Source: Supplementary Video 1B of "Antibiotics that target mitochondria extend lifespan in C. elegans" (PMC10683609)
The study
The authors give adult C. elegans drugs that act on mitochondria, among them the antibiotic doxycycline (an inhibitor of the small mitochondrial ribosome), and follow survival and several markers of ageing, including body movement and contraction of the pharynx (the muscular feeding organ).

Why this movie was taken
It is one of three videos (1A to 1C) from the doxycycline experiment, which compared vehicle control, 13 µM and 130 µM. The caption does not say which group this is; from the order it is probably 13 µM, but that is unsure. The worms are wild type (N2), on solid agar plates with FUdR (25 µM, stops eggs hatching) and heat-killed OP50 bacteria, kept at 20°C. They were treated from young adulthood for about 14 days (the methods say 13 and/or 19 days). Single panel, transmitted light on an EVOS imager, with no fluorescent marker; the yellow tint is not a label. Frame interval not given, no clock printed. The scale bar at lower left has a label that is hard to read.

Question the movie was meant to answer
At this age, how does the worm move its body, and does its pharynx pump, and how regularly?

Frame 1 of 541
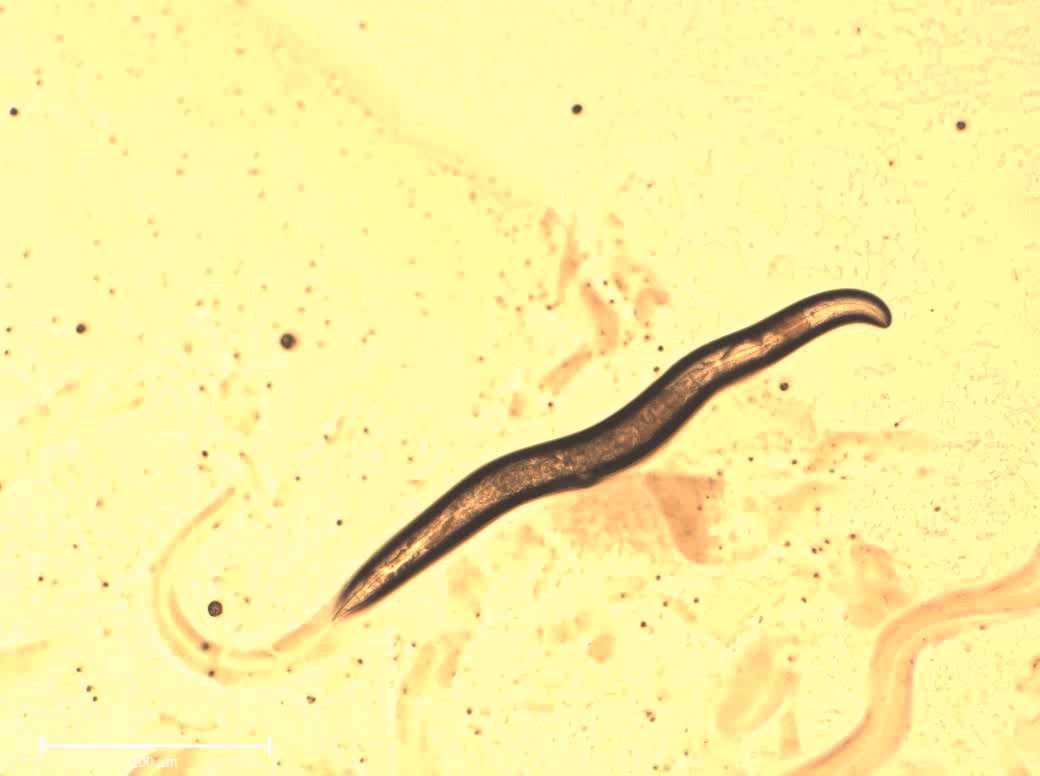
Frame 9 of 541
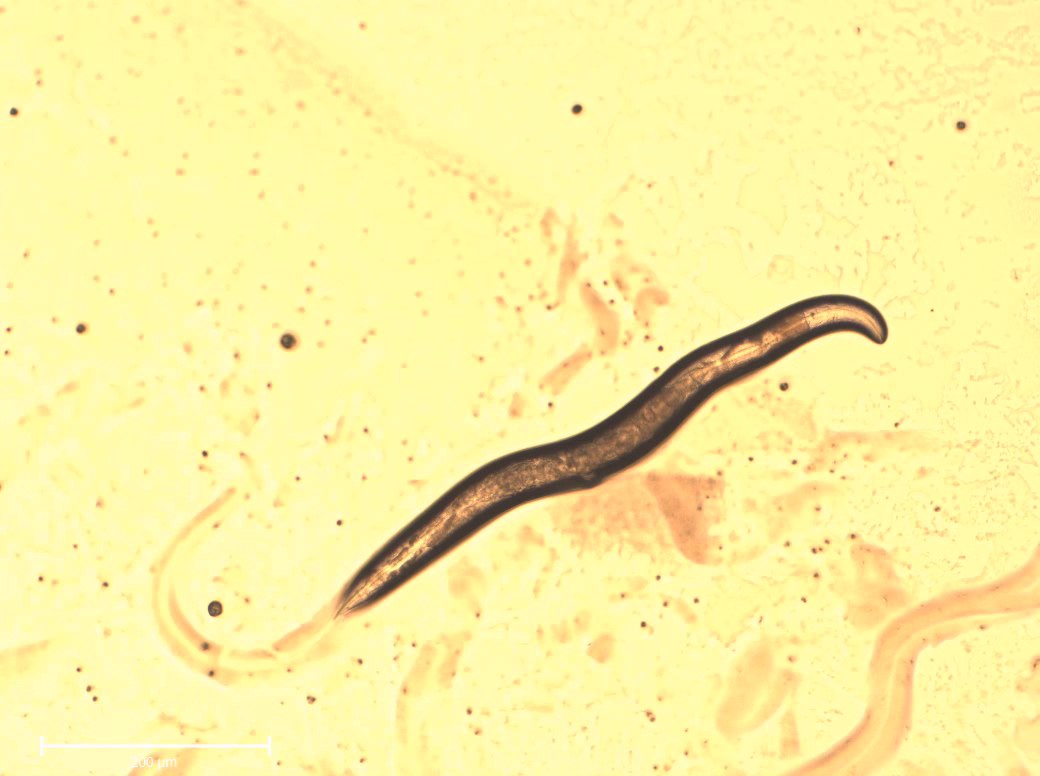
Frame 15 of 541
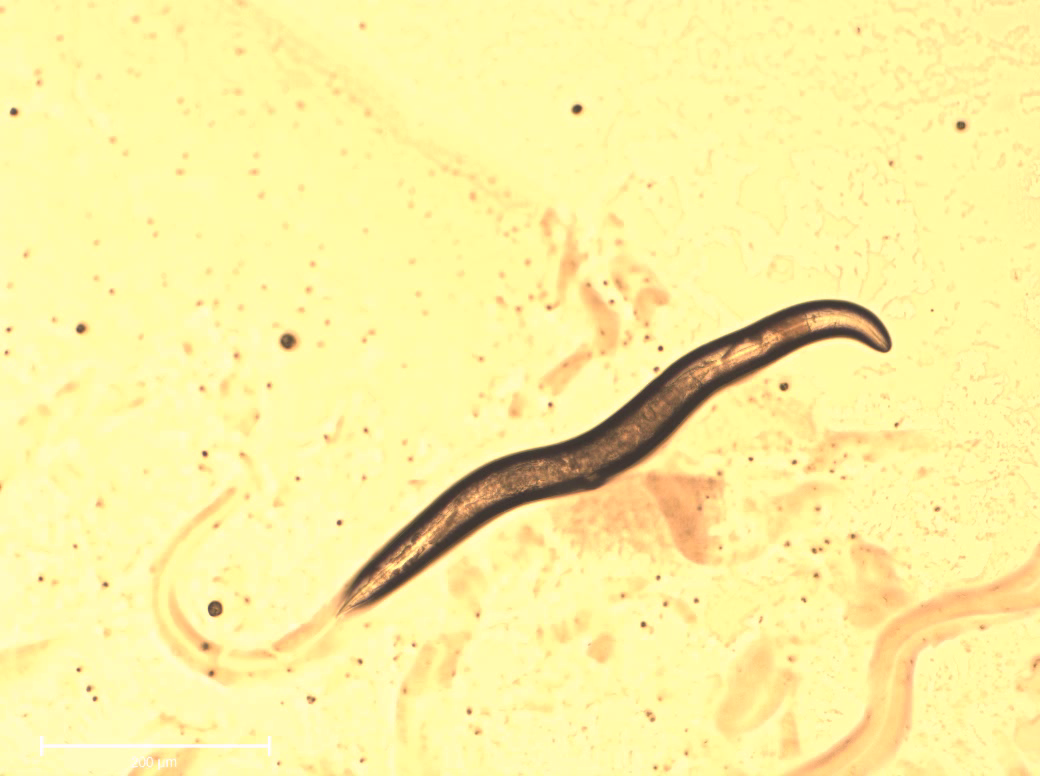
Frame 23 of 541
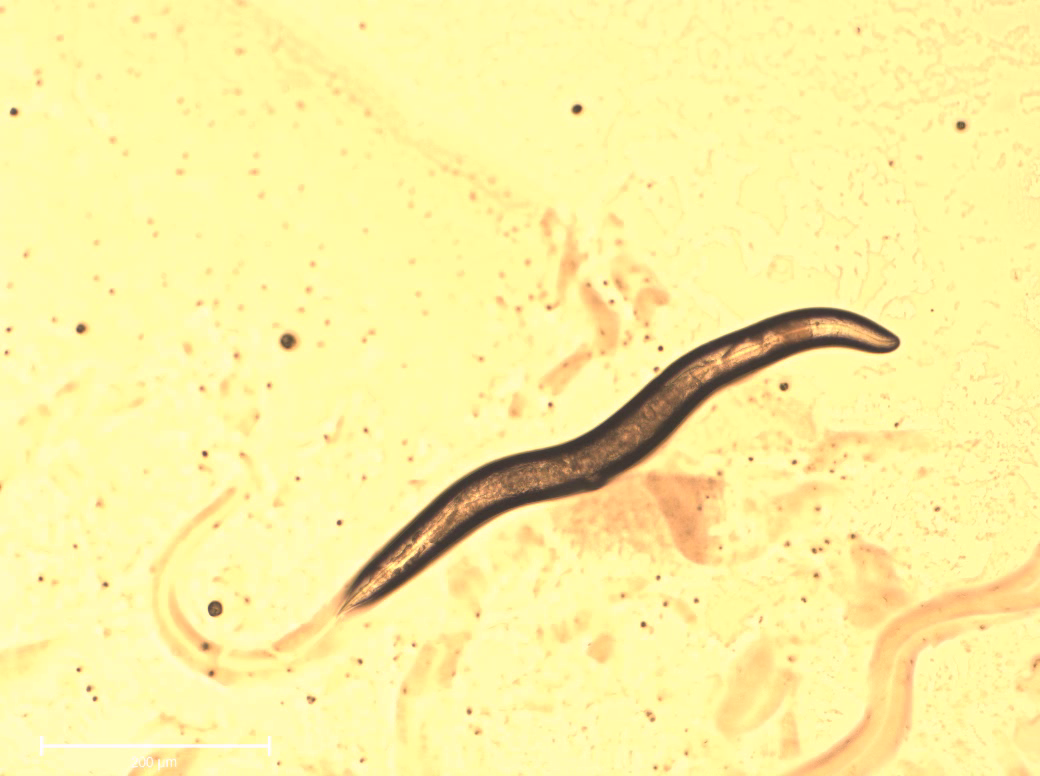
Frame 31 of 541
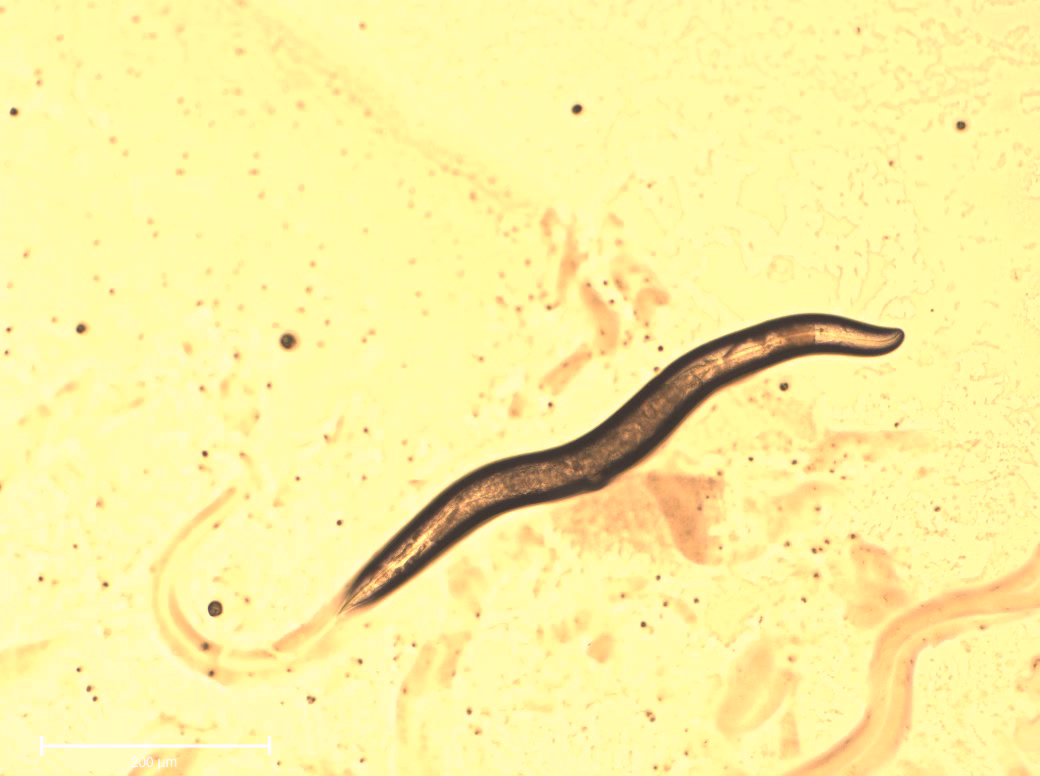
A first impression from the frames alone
Head bends may keep a common spacing even when the side fails to switch. Seen, from the approximate peaks in the notes: ventral 8, dorsal 47, ventral 79, dorsal 121, ventral 141, dorsal 183, dorsal 221, ventral 250, dorsal 278, ventral 314, ventral about 340, dorsal 379, dorsal 417, ventral 463, dorsal 514, ventral 536. Successive peaks are about 20 to 51 frames apart. The three same-side repeats (about 38, 26 and 38 frames) fall inside that range. Inference: one process may time each bend while another chooses its side, so what slips is side choice and not the timing. The notes treat repeats as disturbed alternation and do not consider this. The spread is wide and there are only three repeats, so chance agreement is possible.

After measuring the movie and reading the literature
Old worm's repeated head bends include partial returns
Each of the three times this old worm seemed to bend its head twice to the same side, the head swung part-way back in between, and the similar spacing of the bends is too loose and too rarely sampled to show that timing and side are controlled separately.

What matters most first. The test that would settle this, whether head muscles or their motor neurons fire between the paired bends, cannot be run on this film, and three pairs give little statistical power.

The worm, about two weeks into adulthood and nearly stationary, sweeps its head dorsally and ventrally. The first reader noted three pairs of bends to the same side, spaced like ordinary alternating bends, and proposed that one process times each bend while another chooses its side.

The bends are real: 15 of 16 listed peaks are correctly placed. The spacing holds: same-side peaks are 38, 33 and 37 frames apart, opposite-side peaks 19 to 50, means 36.0 and 34.6.

The inference fails on two counts. First, in 3 of 3 pairs the head swings back by 29 to 44 degrees before bending again, at frames 205, 329 and 399. Whether it passes straight depends on the measure: three of three at the nose tip, by only 4 to 7 degrees, two of three at the head, one of three with a longer lever. So I claim a partial return, not a bend to the other side. Secondly, the opposite-side intervals are too scattered for a tight clock, although a loose one is possible. Copies of the signal with neither timer nor side chooser place every same-side interval within the opposite-side range in about half of runs.

Some results lean the other way. The same-to-opposite ratio in this film is nearer one than in most copies; so close a match arises in 10 to 13 per cent. In the two other testable films, two of four comparisons are similarly close (3 and 6 per cent) and two are not; in one, same-side intervals are shorter (ratio 0.65), and in another half of them lie outside the range. In those films the head rarely passes straight between paired bends.

The likeliest account is one irregular oscillation with swings of varying size. One pair, 183-221, sits on a held dorsal neck bend and resembles the one-sided head-casts of Kaplan et al. (PMC7014571); the other two lack that strong bias. Irregular head movement with senescence is also reported (PMC3604732). A threshold oscillator (PMC8560089) can be neither supported nor excluded.

The source paper uses these films for pharyngeal movement; Figure 1 and Supplementary Figure 1 show survival and lipofuscin. Mechanism, drug effect and rate in seconds are untested: single worms, unlabelled doses, unknown frame interval.

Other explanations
1. Separate timer and side chooser. FOR: same/opposite ratio 1.04-1.07 in 1B; near 1 in 1C head and 2C nose too. AGAINST: 2C head ratio 0.65; 3 of 6 1C head intervals out of range; opposite-side CV 0.26; timer-free copies reach the 1B match in 10-13%. None of these shows a side choice. About 0.06.
2. One-sided head-casts on a held bend (PMC7014571). FOR: 183-221 sits on a neck bent 38-52 deg dorsally; most 1C and 2C pairs never pass straight. AGAINST: the other 2 of 3 pairs in 1B lack a strong neck bias; no neural data. About 0.2 as the main account of all three pairs, about 0.5 for 183-221 alone; it overlaps the best explanation.
3. Curvature-threshold oscillator (PMC8560089). FOR: swing and duration correlate. AGAINST: copies correlate equally (median rho 0.68 v 0.63 observed). Cannot tell.
4. Tracking or playback artefact: no duplicates, returns visible by eye. About 0.02.
5. Drug effect: not testable, one worm per group and unlabelled doses.

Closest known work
Nearest, opened in passages: PMC7014571, Kaplan et al. 2020. Same: head-casts, typically faster, superimposed on slower bends and biased to the side of the preceding bend, with strictly one-sided SMD oscillation; commoner in slow or dwelling worms. Differs: crawling worms with neural imaging; no same- v opposite-side interval comparison in the passages read. Left as new: only that comparison in one nearly stationary, roughly two-week-old worm, and it is inconclusive.
PMC8560089 (passages), Ji et al. 2021: a curvature threshold switches side, so timing and side are one process. Regular crawling.
PMC3604732 (passages), Shingai et al. 2013: head movement more irregular with senescence. Ages A1-A10; no side-repeat analysis in the passages read.
PMC6325537 (passages): RIA feedback limits head-bend extent.
PMC4854516 (abstract opening only): RME sets head-bend amplitude.
No side-independent head-bend timer surfaced in 7 searches.

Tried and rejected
Strict alternation of peaks and troughs as evidence: rejected, true of any trace by definition. 'Half-cycles in the repeats are shorter' (16-22 v 19-50, p = 0.001): not used as a test, since the pairs were picked for small swings. Amplitude-duration coupling as support for a threshold oscillator: rejected. Neck bias as a general cause: rejected, 1 of 3 pairs. Hidden returns survive three angle measures at the 5-20 deg cut-offs, partly lost at 30 deg. Pooling movies: rejected, frame intervals unknown. A check gave no output and was redone; the end of a check failed and was redone. Badly tracked frames in 1C (2), 2C (23 kept) and 2B (25 kept) were interpolated.

